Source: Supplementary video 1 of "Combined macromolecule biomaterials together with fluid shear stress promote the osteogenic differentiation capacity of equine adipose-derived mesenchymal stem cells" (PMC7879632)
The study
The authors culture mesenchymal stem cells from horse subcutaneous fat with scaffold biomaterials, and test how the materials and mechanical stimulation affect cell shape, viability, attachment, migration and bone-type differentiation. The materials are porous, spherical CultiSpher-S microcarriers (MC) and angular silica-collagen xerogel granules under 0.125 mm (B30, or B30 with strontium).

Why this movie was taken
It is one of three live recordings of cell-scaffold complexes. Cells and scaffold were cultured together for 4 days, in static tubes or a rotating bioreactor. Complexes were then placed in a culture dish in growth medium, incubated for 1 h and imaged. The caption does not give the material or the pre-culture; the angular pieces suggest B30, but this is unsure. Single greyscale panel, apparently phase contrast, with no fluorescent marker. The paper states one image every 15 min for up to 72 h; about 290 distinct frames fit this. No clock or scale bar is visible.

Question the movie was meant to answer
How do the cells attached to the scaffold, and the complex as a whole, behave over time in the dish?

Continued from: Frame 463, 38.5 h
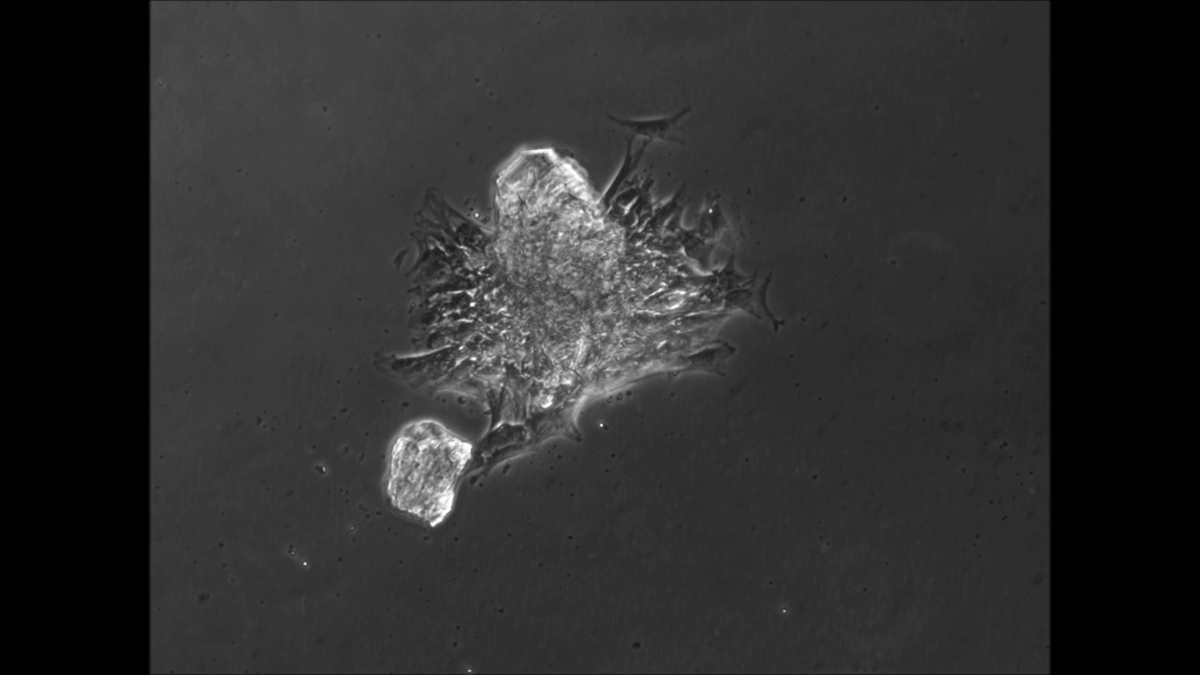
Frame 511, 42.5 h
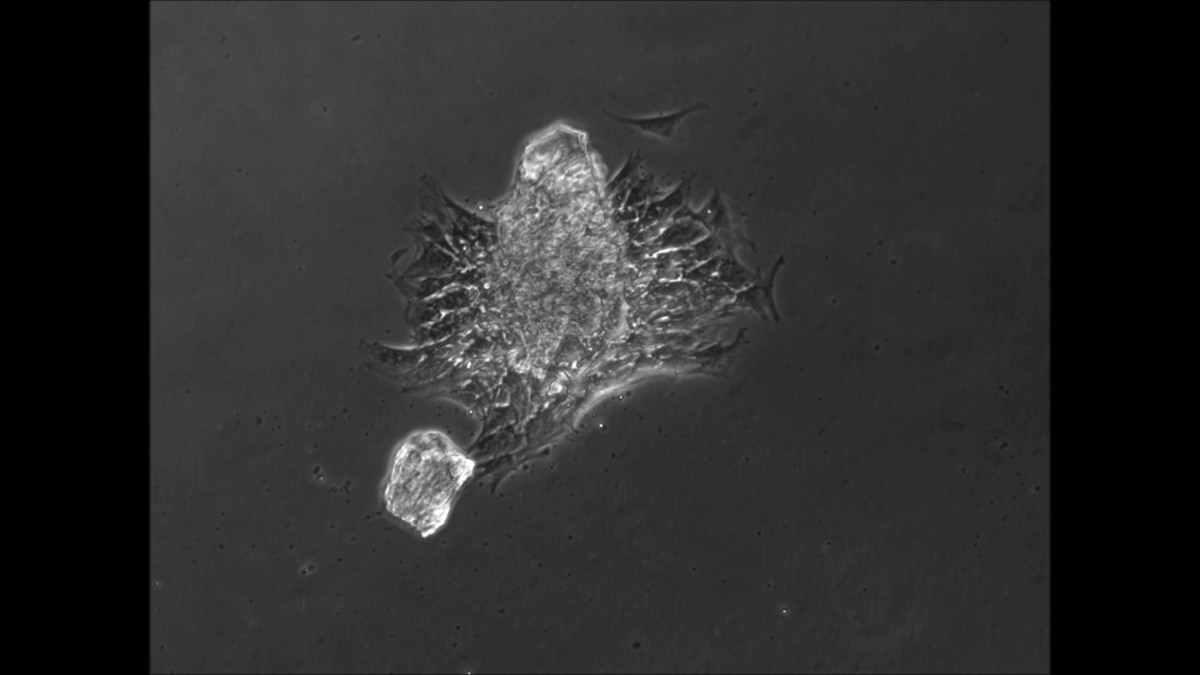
One cell has now broken free of the complex, the first clear case in this movie. Beside the larger lobe, the last thin strands to the outer crescent still reach it at 38.5 h and have come away by about 39 h, recoiling into the skirt as a shortened process. Such a quick release fits failure of a rear adhesion or cell-cell link under actomyosin tension; because the recoil is toward the skirt, the strands may have belonged to a second cell holding the first. The freed cell stays spread, becoming a three-pointed spindle, but moves only slightly.

The larger lobe slides slowly away from the captured granule, and a broad sheet of flattened cells occupies the space between them. Bright borders between cells sharpen on both flanks as the skirts fill in, while the opposite flank loses a pointed foothold and becomes a smooth, taut arc.

The captured granule stays attached at its corner and is pulled inward more and more slowly until about 40 h, then turns back and drifts outward along with its process. The pull has therefore stalled and partly reversed, so capture has not yet become steady retrieval.

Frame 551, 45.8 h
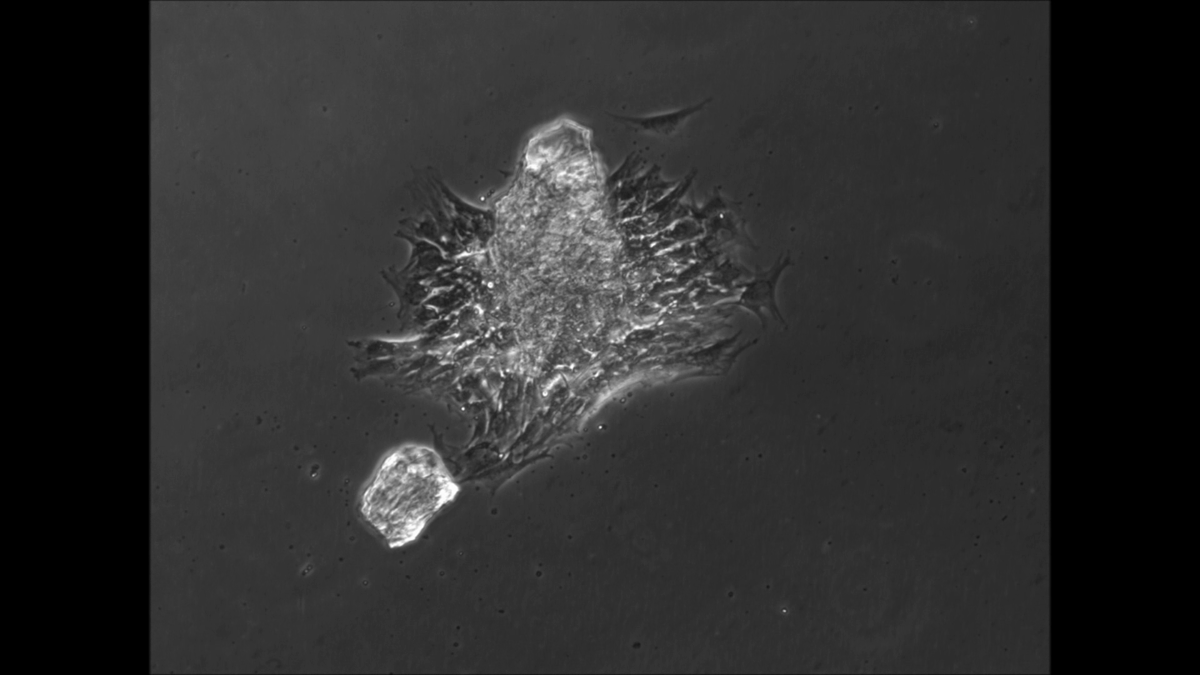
The cells are extending their outgrowth toward the captured granule, and the granule is moving outward with them. It turns and shifts away mainly between about 43 and 44.2 h, then slows almost to rest, with its corner still touching the advancing process. This strengthens the reversal noted earlier: contact persists, but the granule is not being retrieved. The cells behind it probably move forward over the dish while holding its corner, so it rides at their front. Elastic release of tension or direct pushing could also contribute.

At this bridge, elongated cells align toward the granule, and a new thin process emerges beside it by about 45.2 h, probably exploring the dish for fresh adhesions. On the notch-side flank, the lower extension lengthens and forks, while nearby margins become more pointed and concave, suggesting continued protrusion under tension. The webbed foot on the other flank also widens. The freed cell loses its short third point and becomes a slimmer, two-ended spindle but barely migrates.

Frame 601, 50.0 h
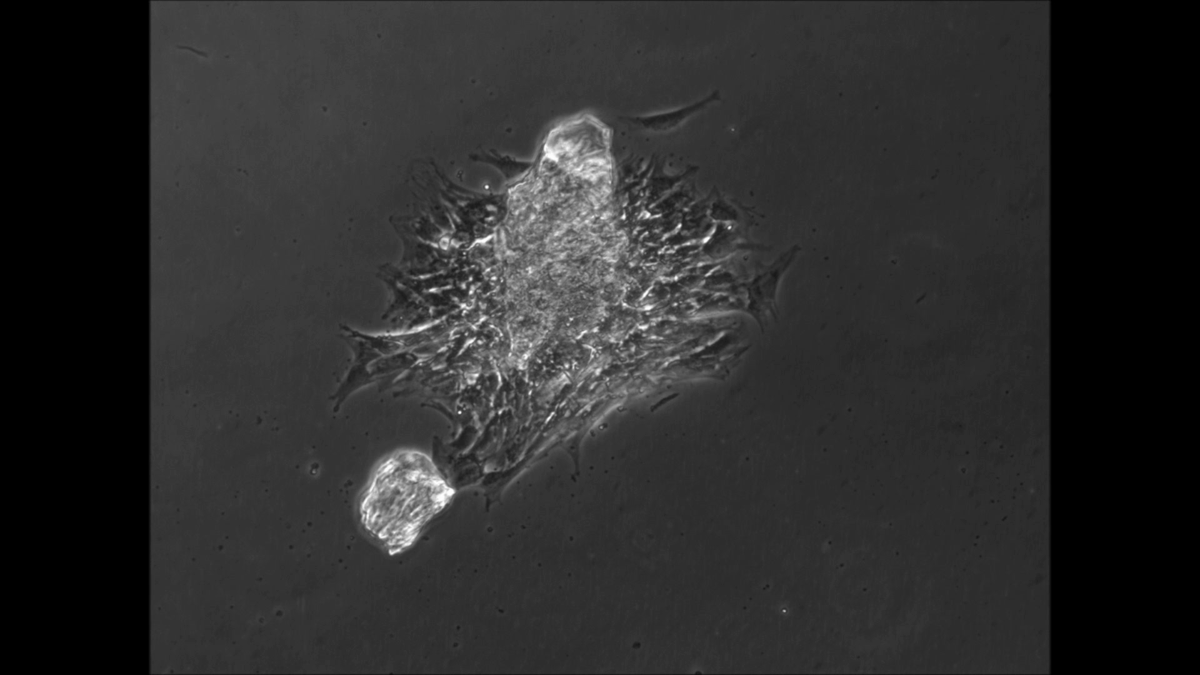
The cells are closing gaps in the skirt by spreading into them, and the scaffold is still being displaced a little over this cell layer. On the flank opposite the notch, the bright, concave arc dims and becomes straighter as flattened cells fill it, and a pointed process emerges from its margin by about 49 h. Tension there has probably passed from a suspended edge to new dish adhesions. The lower notch-side extension widens into a two-pointed foot, and another process appears beside the larger lobe from about 48 h.

The larger lobe and the captured granule, still in contact with the outgrowth, now creep apart by similar small amounts, less than a tenth of the granule's width each. Forces across the complex are therefore closer to balance than when the granule was swinging outward. The outer foot loses a fork and elongates outward, while the freed cell shifts only slightly.

Within the notch-side skirt, a cell rounds up abruptly by 46.5 h, then shrinks over the next two hours without clear daughters, so neither division nor death is established. Short rods appear at changing positions on the dish; they may be debris or microbial contamination.

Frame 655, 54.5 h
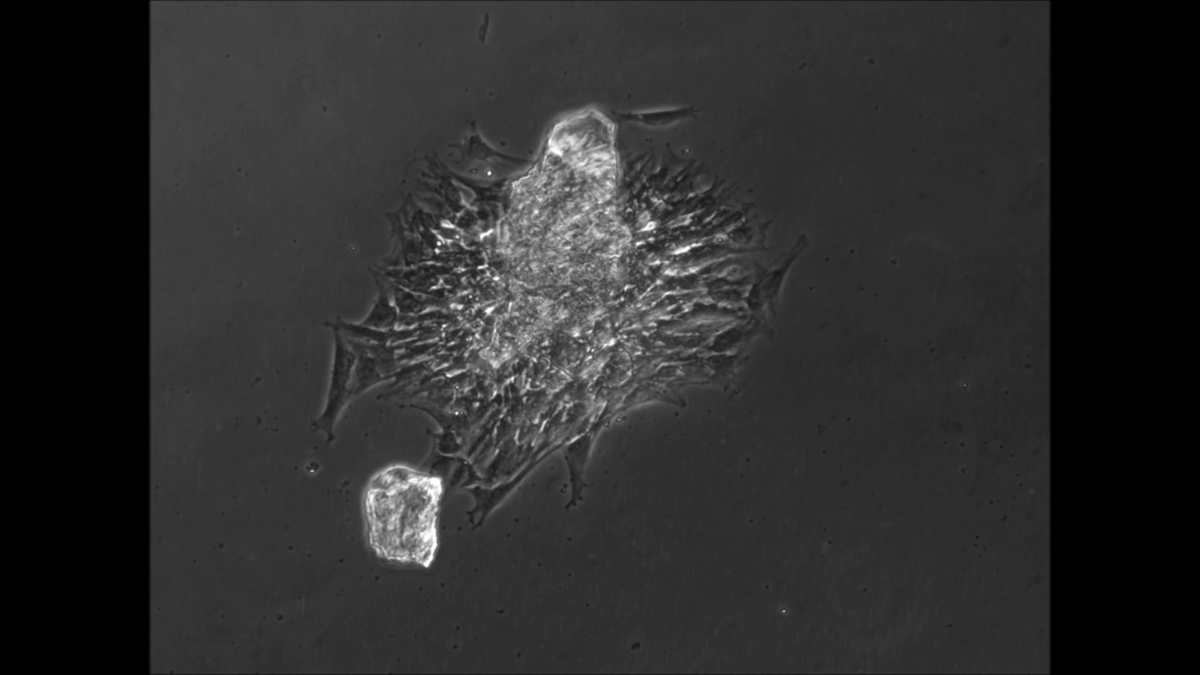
The cells are replacing their direct hold on the captured granule with footholds on the dish around it. The granule turns by about 35 to 40 degrees between 50.5 and 53 h and shifts outward by about one seventh of its width, then nearly stops. Its corner swings away from the leading process, which plants its tip on the dish beyond it and widens by 54.5 h, leaving a taut arc between. A partial release of adhesion under uneven actomyosin pull would explain that turn. A neighbouring, shorter process still meets the corner, so contact is probably kept or remade.

The next process along lengthens and broadens, and the one beside the larger lobe spreads into a branched foot. On the notch-side flank, the two-pointed extension becomes a tethered cell stretched along the margin, its lower tip advancing. Within the scaffold, a pointed fragment end shifts toward this flank as the lower border blurs.

The cell that rounded up in the notch-side skirt at 46.5 h now swells into a cluster of bright, blebbed bodies and breaks into scattered beads by about 53 h. Rounding, shrinkage and fragmentation over more than six hours fit cell death, perhaps apoptosis, much better than division. The first freed cell retracts its outer end and turns slightly while its inner end stays beside the larger lobe, so it is not dispersing.

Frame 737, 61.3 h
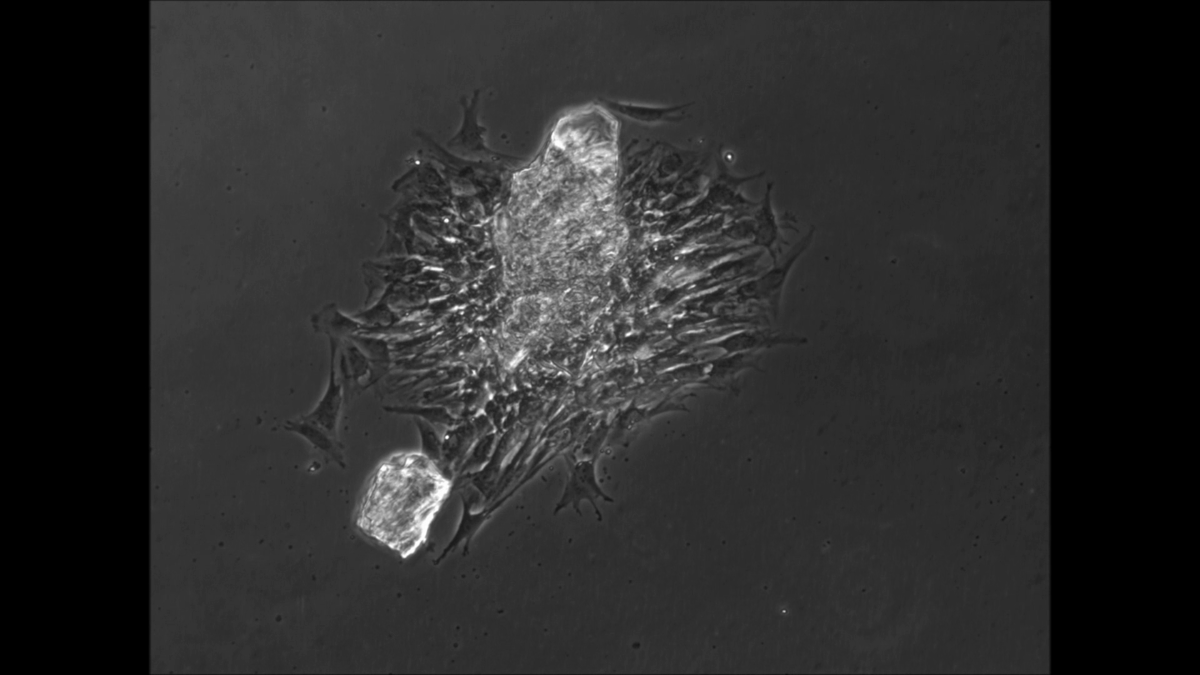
The cells keep spreading over the dish while the scaffold itself comes nearly to rest. The larger lobe, which slid steadily earlier, now barely shifts, perhaps because the surrounding skirt pulls more evenly or bears less on the scaffold.

The captured granule turns back the way it came, mainly between about 56 and 58.5 h, and shifts toward the complex by about one eighth of its width, while its corner stays against the outgrowth. Cells there probably still hold it at one point, and the pull across it has changed side again. The leading process lengthens past its flank, and the next one becomes a many-pronged foot by about 60 h, exploring several new adhesions.

On the notch-side flank, the stretched cell moves its body outward and its rear thins to a stalk, as in mesenchymal migration with a slow-releasing tail. From about 57 h the spread front holds a second dark body with a border between the two, so this is probably a pair of cells in line; no rounding preceded it, so nothing shows that it came from division. Both remain tethered. New processes also emerge on the opposite flank. The first freed cell still lies against the larger lobe, perhaps partly re-adhering. A bright round body drifts in and settles near the skirt; it did not visibly come from division there.

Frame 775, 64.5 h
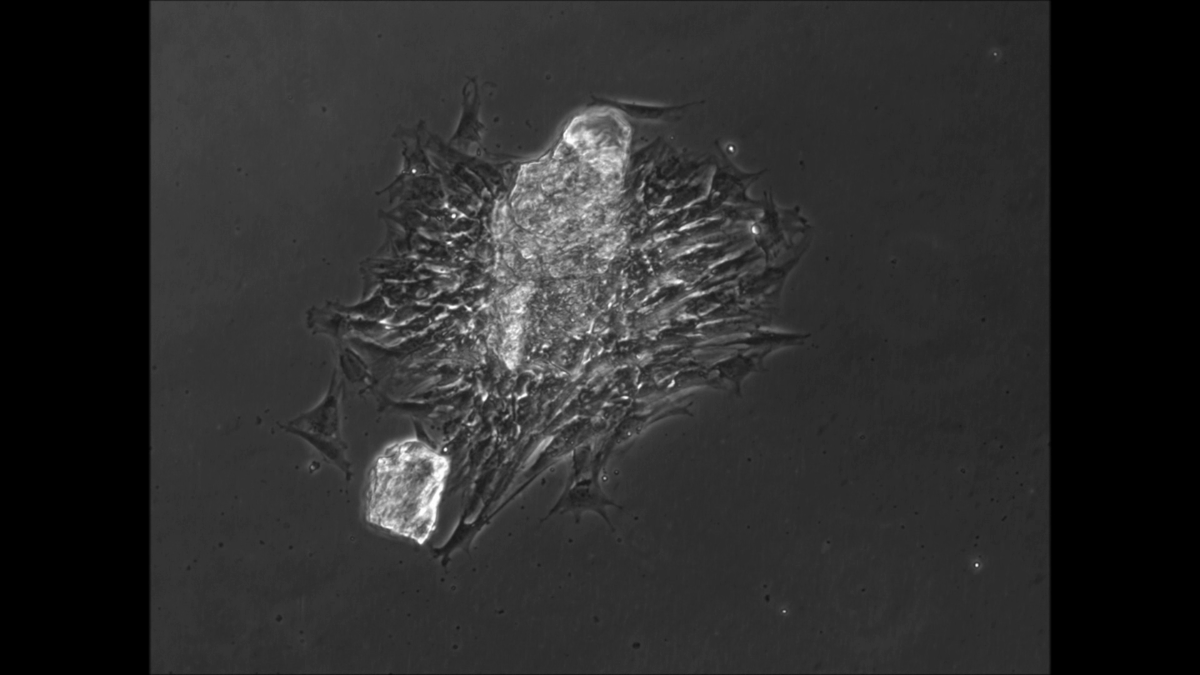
The cells are still rearranging the scaffold, so the near-rest I described at 61 h holds for the larger lobe's position but not for the pieces within the complex. The narrow fragment below it lies obliquely until about 63.4 h, then pivots within roughly an hour to stand in line with the complex, and its outline sharpens. A pivot this quick after a slow phase suggests an attachment gave way under uneven actomyosin pull, although the fragment may also have tipped. The larger lobe's end leans slightly toward the flank opposite the notch.

The captured granule turns gradually and shifts back inward by about one sixth of its width, so its contacts still carry traction. On the notch-side flank, the stretched rear cell loses the upper end of its stalk at about 63 h, and the remainder recoils within half an hour as the cell becomes compact and three-pointed. Its rear has probably detached and retracted, so it leaves the skirt with the second, spindle-shaped body that lies along its front; the two stay together. A bright round body appears in the opposite skirt only at the end and could be a rounded cell or debris.

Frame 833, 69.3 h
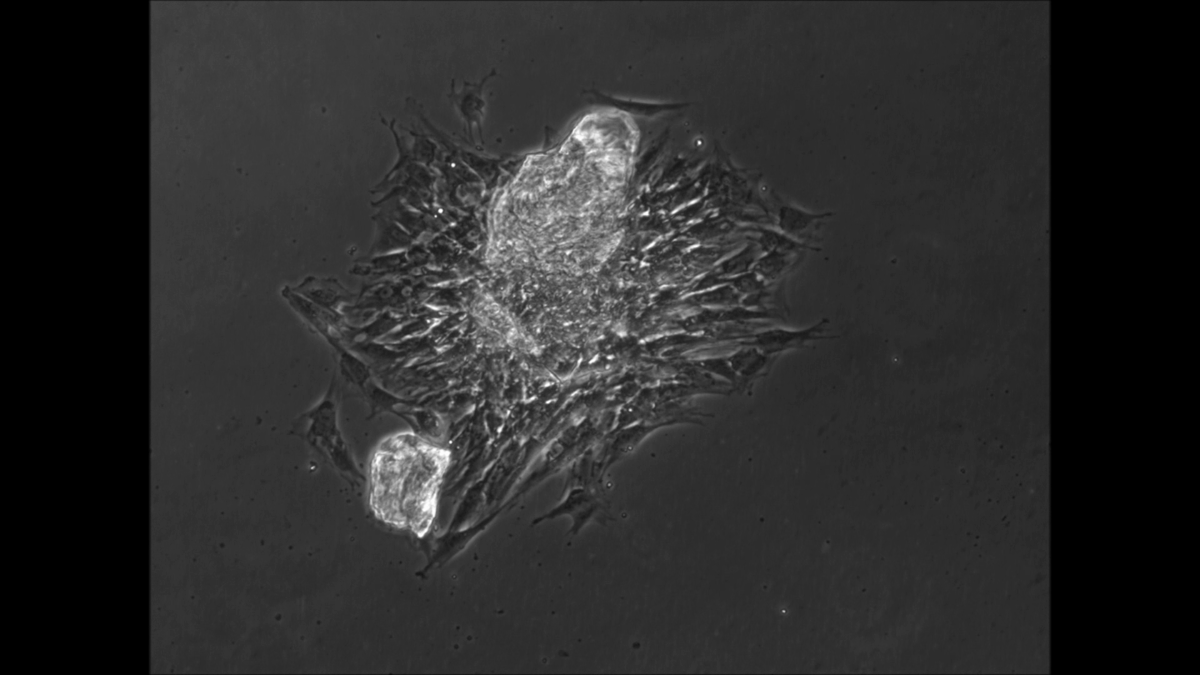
The cells are still repositioning the scaffold pieces as the outgrowth loosens at its edges. The narrow fragment leans slowly from about 66 h, then swings obliquely and dims between 68.5 and 69.3 h, so the alignment I described at 64.5 h did not last. In that same step the larger lobe's outline changes and its lower border sharpens. A linked attachment probably yielded under actomyosin tension, although tipping or refocusing could account for part of the change.

Beside the larger lobe, a protruding cell gathers its body outward and trails thin strands by 69.3 h, as if about to detach. The many-pronged foot likewise becomes compact on a narrowing neck. On the notch-side flank, a cell elongates along the margin and extends outward, and prongs lengthen opposite.

Cells fill the gap behind the captured granule, which turns slightly but barely travels. In the freed pair, the front cell lets go of its outer end and contracts into a short, dark body at about 66.5 h. It then lengthens again along the captured granule's side and reaches it by about 69 h, probably making new adhesions there. A released and reattached end explains this better than division, since only one body results.

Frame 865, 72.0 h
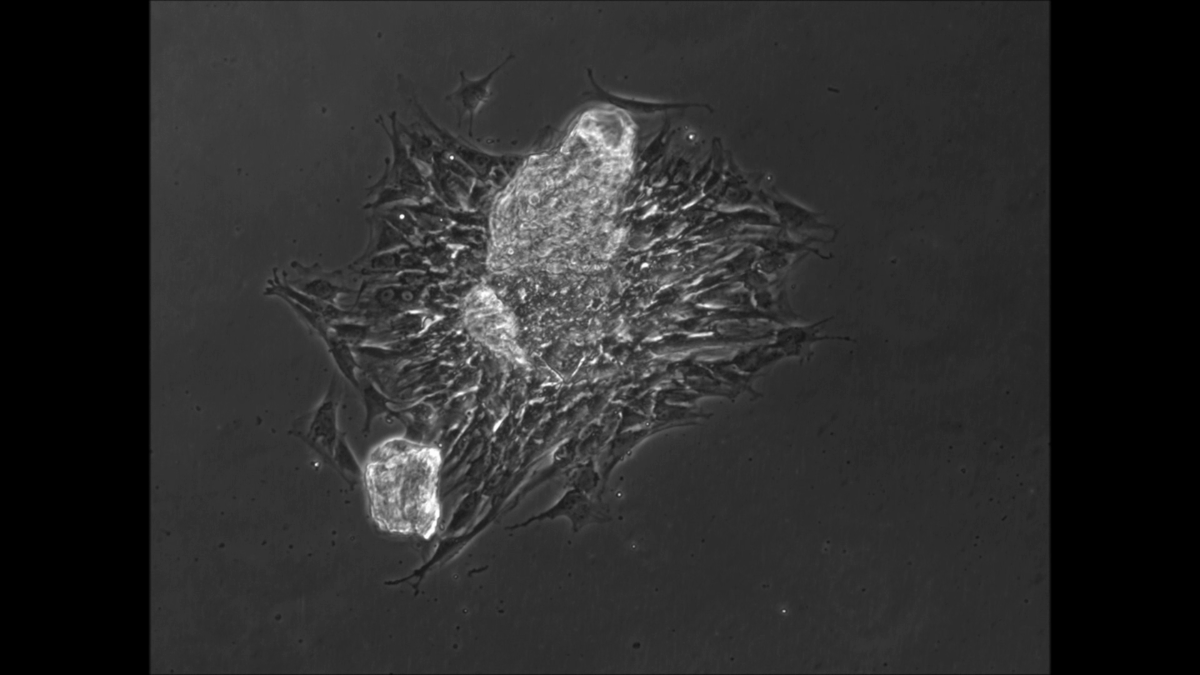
The cells end the recording still moving the scaffold while most of them remain together in a spreading skirt. The narrow fragment leans farther until about 69.8 h, then sharpens, shifts outward and gradually turns back upright. Its swings therefore keep reversing, as expected if it pivots on a few attachments under competing actomyosin pulls, although tipping probably adds to the changes in sharpness. The larger lobe hardly travels.

Beside that lobe, the protruding cell moves outward. One of its two rear strands is lost by about 70.5 h, and the other pulls up until only a small gap separates its tip from the skirt, so its rear has probably just released, making it the next cell to leave. The many-pronged foot stays in contact with its neighbour and, instead of regaining its prongs, becomes polarised: it draws out one long, thin process toward the captured granule's side, so its narrowing neck did not lead to release.

The captured granule turns and shifts slightly outward as the leading process beneath it lengthens and forks. The front cell of the freed pair narrows against the granule's side and stays in contact. Over three days, coherent outgrowth has been the main behaviour, with few escapes; how much division contributed remains unresolved.

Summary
Mesenchymal stem cells hold granules together while gripping the dish, probably through integrins. They spread by protrusion, and actomyosin tension can move whatever they hold. From 0 to 2.8 h nearly all cells stayed on the scaffold while its pieces began shifting; a few thin, dark tips at one end, visible from about 0.3 h, were probably the first dish contacts. These multiplied from about 5 h into clear anchors by 9 h. By 23 h anchors lay on several sides, and by 29 to 36 h they had merged into a skirt. One process reached the separate granule by about 32 h. That granule stayed still until about 36.7 h, was drawn inward for some three hours, then moved outward, turning back and forth and ending about one fifth of its width from where it started. The larger lobe moved about one granule width, mostly toward the notch side before 36 h and then slowly away from that granule, slowing by about 61 h, while the narrow fragment kept swinging to 72 h. One cell broke free at about 39 h and a probable pair at about 63 h, and another was probably just detaching at 72 h; most stayed in the skirt. One skirt cell rounded up at 46.5 h and fragmented by 53 h, probably dying. Migration and spreading are visible; the share due to division is unresolved.

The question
The movie answers the question clearly for this one complex and partly in general. Attached cells remain able to adhere, spread and migrate: they are almost confined to the scaffold at 0 h, anchored at its outer end at 9 h, and surround it at 38.5, 54.5 and 72 h. The complex does not disperse. It is remodelled, displaced over its outgrowth, and linked to a neighbouring granule (38.5 h). Few cells leave here, but this is not general. In the study's other two recordings, apparently one continuous sequence of a single larger, rounded body, many cells spread out singly across the dish. Those recordings carry no label in view and differ in shape, probably material, and cell load, so the contrast cannot be assigned to scaffold or stimulation. The movie does not establish division, bone-type differentiation or viability of hidden cells. Without a confirmed material or pre-culture, it cannot show what the scaffold or mechanical stimulation contributed.

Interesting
First, the captured granule resists for hours and then starts moving abruptly, but it keeps moving for about three hours and slows gradually. That suggests its adhesion to the dish failed and cells went on pulling, rather than a single stick-slip jump. Cell-driven movement is likely; the sudden loss of dish adhesion is less sure. Traction force microscopy with blebbistatin washout, at shorter frame intervals, could test it.

Second, the skirt stays coherent, and escapes follow stretching and loss of a thin stalk. At the first escape the strands recoiled into the skirt, as if a neighbour had been holding the cell. Cell-cell adhesion, perhaps N-cadherin, may restrain dispersal; this is a moderate-confidence guess, since shared matrix or crowding could do the same. Blocking N-cadherin, or labelling it live, should change or mark the escapes.

Third, the thick, dark smaller lobe becomes a low, granular zone between the larger lobe and the fragment by 72 h. It may have been largely cells and matrix that flattened out, or its granules may have separated or partly dissolved. Confidence is low, because focus and overlap also change. Confocal imaging of labelled granules, nuclei and collagen, with silicon release measured in the medium, would distinguish these.

